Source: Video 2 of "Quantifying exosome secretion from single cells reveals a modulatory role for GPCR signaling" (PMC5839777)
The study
The authors build pH-sensitive fluorescent reporters from tetraspanin proteins and use live imaging of single cultured cells to study fusion of multivesicular bodies (MVBs) with the plasma membrane, the step that releases exosomes.

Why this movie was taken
It is part of the basic description of the reporter, which was mainly characterised in HeLa cells; here it is filmed in another human line, SiHa. No stimulus or inhibitor is mentioned for this movie. The cells express CD63-pHluorin: CD63 with a pH-sensitive GFP in its first extracellular loop, designed to be dim in an acidic compartment and bright at neutral pH. Imaging is by TIRF microscopy, which mainly shows signal at or near the membrane facing the coverslip. Single greyscale panel, at room temperature. The methods give 2 images per second unless noted otherwise; the rate for this movie is not stated separately, and many file frames are duplicates. No clock or scale bar is printed.

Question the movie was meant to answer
How does the CD63-pHluorin signal at the surface of SiHa cells behave over time, and where in the cell?

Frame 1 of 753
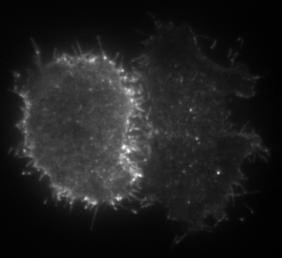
Two neighbouring SiHa cells, a human cervical carcinoma line, carry CD63 on the membrane they press against the glass. CD63 is a tetraspanin that cycles between the plasma membrane and late endosomes, and it is enriched on the vesicles inside multivesicular bodies. The pHluorin sits in a loop that faces the acidic endosome lumen, so protons keep it dim there. When an MVB fuses with the plasma membrane, its lumen opens to the neutral medium, and the reporter should brighten abruptly at that spot. It should then fade as CD63 diffuses away, or persist where exosomes stay attached. The movie asks whether and where such bursts occur without a stimulus.

At the start, both cells already have a surface pool of CD63, seen as a diffuse haze over the ventral membrane. The left cell is brighter, probably because it expresses more reporter. Its CD63 signal is strongest along the ruffled, filopodia-rich margin and the contact with its neighbour, where folded membrane may simply stack more reporter. The right cell is dimmer but holds a few compact bright spots beneath its body. These could be recent fusions, retained exosomes or near-neutral endosomes; one frame cannot distinguish them.

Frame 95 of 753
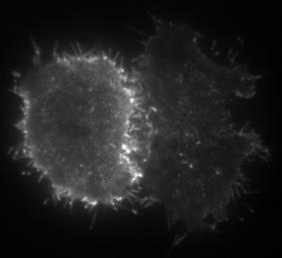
Both cells already show probable MVB fusions without any stimulus. The left cell bursts first: by about frame 21, three CD63-pHluorin spots switch on well inside its margin, each within one image step and without a clear precursor. The two in the lower contact half halve in contrast over about 8 file frames; the third lasts only a few. A weaker spot near the upper contact follows and holds longer.

The right cell then adds several bursts at separate sites under its body between about frames 37 and 73. In one, the centre fades while a faint ring widens around it and the summed signal hardly falls, as expected if CD63 spreads into the plasma membrane. The brightest flares at a site already marked by a faint, stationary spot, so a docked MVB with a mostly quenched lumen probably fused there; it is dimming slowly now. Such sudden onsets fit neutralisation better than slow approach to the glass, though a fast arrival is not excluded.

The three spots present at the start clear independently: one is lost early, one by mid-interval, while the one nearest the outer edge dims slowly in place, perhaps because exosomes stay attached there. The margin pool persists, and a bright-tipped protrusion appears at the contact.

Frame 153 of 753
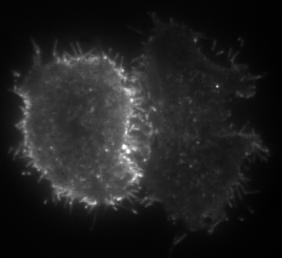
Both cells keep producing brief CD63 bursts, so probable unstimulated MVB fusion continues under each. In the left cell, a spot flashes well inside the margin within one image step; its centre collapses over the next few file frames into a low, wider haze while most of the summed signal remains, the clearest sign yet of CD63 dispersing into the plasma membrane. Another spot near the upper contact is also short-lived. One nearer the lower contact side brightens from a faint spot and stays put with little dimming, perhaps because exosomes or a slow-to-collapse MVB hold CD63 there. Further spots have just appeared.

The right cell shows a different sequence: a CD63 structure is visible early, travels toward the outer margin, then stops, brightens sharply and is fading slightly now. This was probably an endosome carried along the cytoskeleton that then docked and fused, though moving closer to the glass could also brighten it. Because it was visible while moving, its lumen was probably not fully acidic. A second spot in this cell flares and fades without travelling. The older spots beneath the body keep dimming, while the bright margin holds steady.

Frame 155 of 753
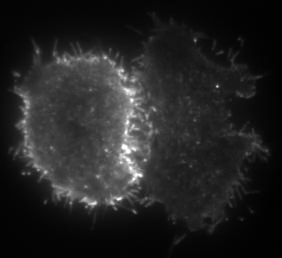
The left cell probably adds another CD63 event just inside its lower margin, where a compact spot now stands that was much weaker a moment ago. A fainter, elongated CD63 structure lay slightly deeper in the cell and is no longer distinct. An MVB may therefore have moved the short distance to this site and become brighter on docking or fusing, but the two could also be unrelated. With only one sampled step, and no spreading halo yet, fusion is not established: a partly neutral endosome entering the TIRF field would look much the same.

The nearby spots further inside this cell hold their positions and contrast, so their CD63 has not dispersed over this very short interval. The right cell's brightest spot also stays fixed and is no weaker. Both cells, including the margin, contact and ventral haze, brighten together by roughly a tenth in this one step; a shared focus or illumination change explains that better than CD63 delivery in both cells at once.

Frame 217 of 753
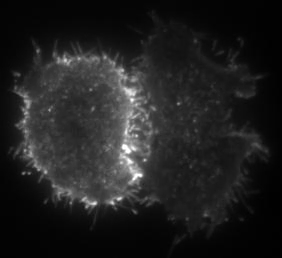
The left cell keeps producing brief CD63-pHluorin bursts at separate sites, so probable MVB fusion is ongoing rather than tied to one hot spot. The spot just inside its lower margin vanishes almost at once, and another nearby is equally short-lived. A bright spot then flares near the contact and collapses within a few file frames. The next appears on the opposite side of the cell and has already weakened into a few specks, perhaps CD63 or exosomes beginning to spread.

Other sites hold their CD63 much longer and end differently. Of the two spots in the lower contact half, one dims gradually in place, which fits slow collapse of the MVB or slow loss of attached exosomes. The other stays almost constant for nearly the whole interval, then disappears within a few file frames. Abrupt loss after a long hold suggests a sudden step, such as exosomes detaching, a compartment resealing and acidifying, or an endosome leaving the membrane, rather than free diffusion.

In the right cell, the spot that had travelled outward fades in place, then disappears quickly, while a new one has appeared under the body. The bright margin persists throughout, so the fading of these spots is local.

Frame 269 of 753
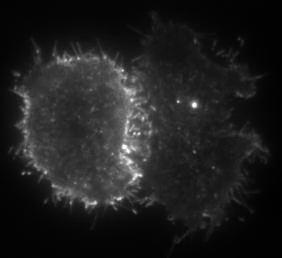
The right cell produces its strongest CD63-pHluorin burst so far, probably an MVB fusion that exposed a large CD63 load. The spot switches on under the cell body, where no comparable precursor was visible, then stays in place and is only slightly smaller and dimmer now. Abrupt onset without visible approach favours neutralisation on fusion over an endosome drifting into the TIRF field. Its slow decay suggests CD63 held at the site, on attached exosomes or in a slowly collapsing MVB. This cell's dim surface pool therefore does not predict how bright a single event can be.

Close by, the older spot became a brighter pair; one member was quickly lost while the other persists, so neighbouring sites can differ in how long they hold CD63. A weaker spot toward the outer margin also lingers.

In the left cell, a faint CD63 spot flares sharply, then fades within about two sampled steps, perhaps a docked MVB fusing. Other brief spots appear elsewhere, including near the lower margin, while the margin pool persists.

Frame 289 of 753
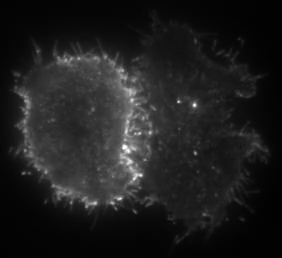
Neither cell shows a clear new CD63-pHluorin burst over this short interval, so probable MVB fusion looks intermittent, with quiet gaps between events. The right cell is instead slowly clearing CD63 from its large burst: the spot shrinks and dims step by step without moving, and no spreading halo is resolved. The smaller spot beside it does not dim in parallel, so the decline is local rather than general photobleaching. That fits gradual loss of CD63 from one site, by slow escape into the plasma membrane, release of attached exosomes or reacidification of a resealed compartment.

Deeper under the same cell body, a faint spot brightens modestly and gradually, more like an endosome nearing the membrane than an abrupt fusion, while the weak spot toward the outer margin fades. In the left cell, a dim, irregular CD63 cluster lingers beneath the centre without flaring, and the margin and contact pool holds steady.

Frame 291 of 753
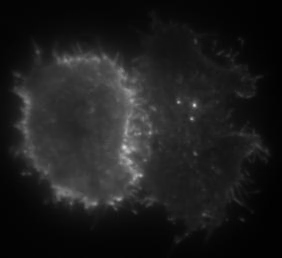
The right cell breaks the quiet gap with a new CD63-pHluorin burst, probably another MVB fusion, under the cell body beside the two persisting spots. A compact spot now stands where no distinct precursor was visible just before. This abrupt appearance fits acidic lumen being neutralised as it opens to the medium, although an endosome entering the TIRF field within one sampled step remains possible. No spreading halo is resolved, so CD63 still appears concentrated at the site.

The two neighbouring spots stay in place and remain bright, so the new signal is an added event rather than one of them moving. Three sites so close together hint at a local supply of MVBs or a favoured docking area, though chance clustering cannot be excluded. The left cell shows no clear new burst; its margin and contact look softer, probably from focus or compression, so this should not be read as CD63 dispersing.

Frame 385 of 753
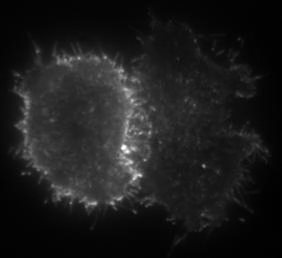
The right cell empties its cluster of bright CD63 sites at different rates. Two of the three spots under its body dim within the first sampled step, while the brightest stays in place and fades slowly to near background. A fourth spot flares beside them and is gone by the next sampled moment, so one small region probably hosts several MVB fusions, some releasing CD63 fast and others holding it. This strengthens the case for a local docking area or MVB supply.

Deeper in the same cell, a weak CD63 structure creeps outward, dims midway, then brightens as it moves on. This is probably an endosome on the cytoskeleton. Because it is still moving, approach to the glass explains the brightening as well as fusion does.

In the left cell, one CD63 spot at the contact brightens, then persists, more like folded membrane or retained exosomes than a brief burst. The margin looks crisp again, confirming that its earlier softness was not CD63 dispersal.

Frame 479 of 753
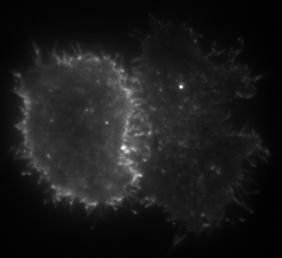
Both cells keep producing CD63-pHluorin bursts one after another at scattered sites, so probable MVB fusion is not confined to the earlier cluster. In the right cell at least six spots switch on in turn, most without a clear precursor. The brightest, near the contact, has a surrounding glow, halves over roughly 18 file frames and shrinks in place to a dim remnant. Two others, one nearer the outer margin and one where earlier events clustered, collapse within about two to four file frames into low, irregular haze, as expected if CD63 spreads into the plasma membrane. Two more, deeper under the body, decay in place over somewhat longer. The last has just switched on farther from the cluster and is still bright. Bursts in one cell therefore lose CD63 at clearly different rates.

In the left cell, a faint spot inside the outer margin flares several-fold in place and then fades slowly to a weak residue, as if a docked MVB fused and some CD63 stayed behind. A small, weaker spot nearer the contact appears later and persists, so an endosome entering the TIRF field is equally likely there.

The bright contact spot endures through all of this, which again sets it apart from the bursts.

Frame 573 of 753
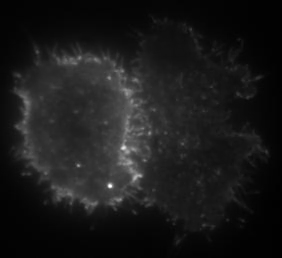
The left cell now gives the longest docking-then-fusion sequence so far. A soft CD63-pHluorin patch appears near the lower contact side, sharpens into a faint spot and waits there with little change for more than 50 file frames, then flares several-fold within one image step at the same site. An MVB, dim because its lumen is still acidic, probably tethered at the membrane before fusing and neutralising its reporter. Because it barely moved before flaring, simple drift toward the glass is a weaker explanation. A smaller spot also switches on deeper in this cell, with at most a brief faint precursor.

The right cell's last burst dims in place to a weak remnant, and three more clear bursts follow. One under mid-body collapses within a few file frames into a faint, wider haze, so most of its CD63 probably spreads quickly. A smaller one flares near the upper contact side. Soon after, a stronger one lights up at a site under the body that had already flared in the previous interval, and fades more slowly. Membrane docking sites may therefore be used more than once.

By contrast, the left cell's small spot near the contact fades slowly without flaring, so a partly neutral endosome remains plausible there. The margin pool and contact spot persist.

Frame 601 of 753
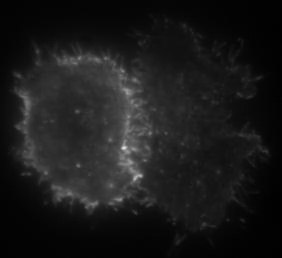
The left cell's docked MVB now completes the expected sequence, which strengthens the fusion reading. The flared CD63-pHluorin spot stays bright for a few file frames, drops sharply, then becomes a weaker, blurred patch in a slight haze and leaves only a faint residue. CD63 is probably spreading into the plasma membrane, with a fraction held at the site. The smaller spot deeper in this cell dims by only about a third over the same time, against roughly four-fifths at the flared site, so photobleaching cannot explain the loss. Another faint isolated spot higher under this cell slowly strengthens without flaring, as a docking endosome would.

Near the upper contact, a compact spot turns diffuse while another flashes briefly closer to the margin. Both are soon lost and the membrane there looks hazy, as if CD63 from two quick fusions were dispersing, although one moving endosome remains possible.

Beside the bright contact spot, a dim CD63 structure emerges gradually and stays, more like an endosome nearing the membrane than a fusion. The right cell shows only one weak, brief flash, and is otherwise in a quiet gap.

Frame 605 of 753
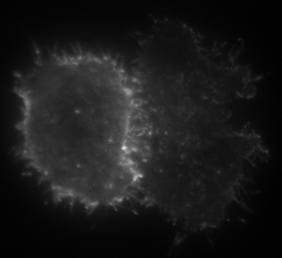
Neither cell shows a clear new CD63-pHluorin burst, so probable MVB fusion is in another short quiet gap. Both cells blur and dim together for a moment, then recover with their margin, contact and main spots in the same places. That is a brief loss of focus, not CD63 dispersing or endosomes reacidifying.

In the left cell, the two isolated spots under the body return to their original sites, so their CD63 is probably held there, on docked or slowly collapsing MVBs or on attached exosomes. The lower one comes back smaller and weaker while the upper one is nearly unchanged, which hints at slow local loss of CD63, though slightly different focus could contribute.

Near the lower contact corner, a soft CD63 patch now looks like two adjacent specks. CD63 may be redistributing there, or a small endosome may have moved in, but the change is too small to call a fusion.

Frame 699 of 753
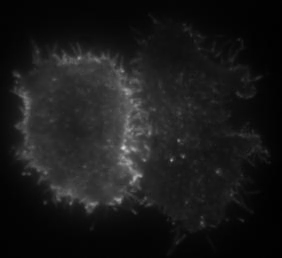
Both cells leave their quiet gap in a dense run of CD63-pHluorin bursts between about frames 619 and 643. In the right cell, a spot without a clear precursor blazes, halves over about 14 file frames and leaves a weak remnant. A neighbour closer to the outer margin then flares at a site already marked by a faint spot, so a docked, mostly quenched MVB probably fused there; it dims more slowly. In between, two spots elsewhere under this cell switch on and collapse within a few file frames into soft haze, as expected for fast spread of CD63, and one of them lies where this cell flared much earlier.

The left cell joins in. Its lower isolated spot is lost early, but the upper one, which had waited in place, jumps about threefold within one image step, then fades over tens of file frames: a second clear sequence of waiting, flaring and decay, and probably a docked MVB fusing. Moments later a strong spot flares near the upper margin without a precursor.

Nearer the contact, three smaller spots then accumulate one by one under the right cell. The first two arrive weakly and persist, so endosomes settling against the membrane are as plausible as fusion; the last appears abruptly and fades. The surface pool persists along the margin and contact.

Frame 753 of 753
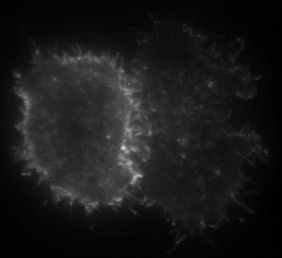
The right cell ends the movie with another probable MVB fusion, in a part of its body away from the three small spots. A compact CD63-pHluorin spot blazes there, drops over a few file frames, and becomes a soft, wider patch at the same site. That is the expected order for lumen neutralisation, then CD63 spreading with a fraction retained. A faint speck lay nearby beforehand, but whether it was the docked MVB is unclear.

The three spots nearer the contact clear separately: the lower inner one fades first and the third lingers weakly. Beside the upper one, a neighbour switches on abruptly, halves within a few file frames and brightens again weakly later. This neighbour lies where two earlier bursts occurred, so one membrane site may receive MVBs repeatedly.

The left cell gives an equally clear burst near its upper margin: with no precursor, a spot brightens over two image steps, then its centre collapses into a faint, wider haze within about ten file frames, probably MVB fusion with rapid CD63 spread. A weaker spot close by, at an already faint site, brightens briefly. Just inside the contact, another spot brightens gradually and stays compact, more like an endosome settling at the membrane. The surface pool persists, so unstimulated bursts remain brief, local and scattered under both cells.

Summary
In both SiHa cells, CD63 cycles between late endosomes and the plasma membrane. Its pHluorin is dim in an acidic MVB lumen and should brighten when fusion opens that lumen to the medium. The movie prints no clock, so times are file frames.

A surface pool of CD63 is present from frame 1 and persists along the margin and contact to frame 753. It dims by about a quarter, similarly at the margin and under both bodies, so mostly by bleaching or drift. Against it, probable MVB fusions appear as brief spots without a stimulus in both cells from the start: the left cell by frames 13–21, the right from about frames 37–73. The right cell's largest burst comes at frame 251, and dense runs follow at about frames 431–475 and, in both cells, 619–643. Many bursts switch on within one image step. In the left cell, spots wait in place and then flare at frames 571 and 639. Short quiet gaps intervene around frames 289 and 605. Many bursts halve within 4–20 file frames, while others hold CD63 far longer.

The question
The movie answers this partly. CD63-pHluorin behaves as two populations: a lasting surface pool, strongest at the left cell's margin and contact (frames 1–753), and transient spots mostly under the cell bodies. Frames 41, 125, 517, 627 and 739 show the fusion signature best: the centre collapses while a low haze remains around it, as CD63 spreads. The location is fairly clear, although the bright margin could hide events. Fusion is still inferred, because no pH-insensitive tag or acid wash separates it from a partly neutral endosome arriving quickly in the TIRF field. Real durations and rates cannot be given, since the frame interval is not stated.

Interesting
1. Bursts concentrate under a central part of the right cell, and several sites there flare more than once (for example frames 457, 539 and 705). This could mean a local MVB supply or reusable docking sites. Confidence is moderate for the central zone, but low for repeated sites, which exceed chance only slightly once that zone is allowed for. Test spatial statistics across many cells, with microtubules labelled and then depolymerised.

2. Neighbouring sites lose CD63 at very different rates, and one left-cell spot holds steady for nearly 100 frames, then vanishes within a few (frames 117–215). Fast loss could be diffusion into the membrane; slow or abrupt loss could be attached exosomes, slow MVB collapse, resealing or departure. In other cells, tetherin prolongs exosome exposure at the surface (PMC12712889). Confidence is high for the difference, low for its cause. Test with brief acidic washes, which quench only lumens open to the medium, and tetherin knockdown.

3. Some MVBs seem to wait as faint, nearly stationary spots before flaring, in both cells (frames 67, 241, 427, 571, 637 and 639). This could be a tethering or priming stage. Confidence is moderate. Test by adding a pH-insensitive red tag to CD63, imaging faster, and depleting candidate tethers or SNAREs.

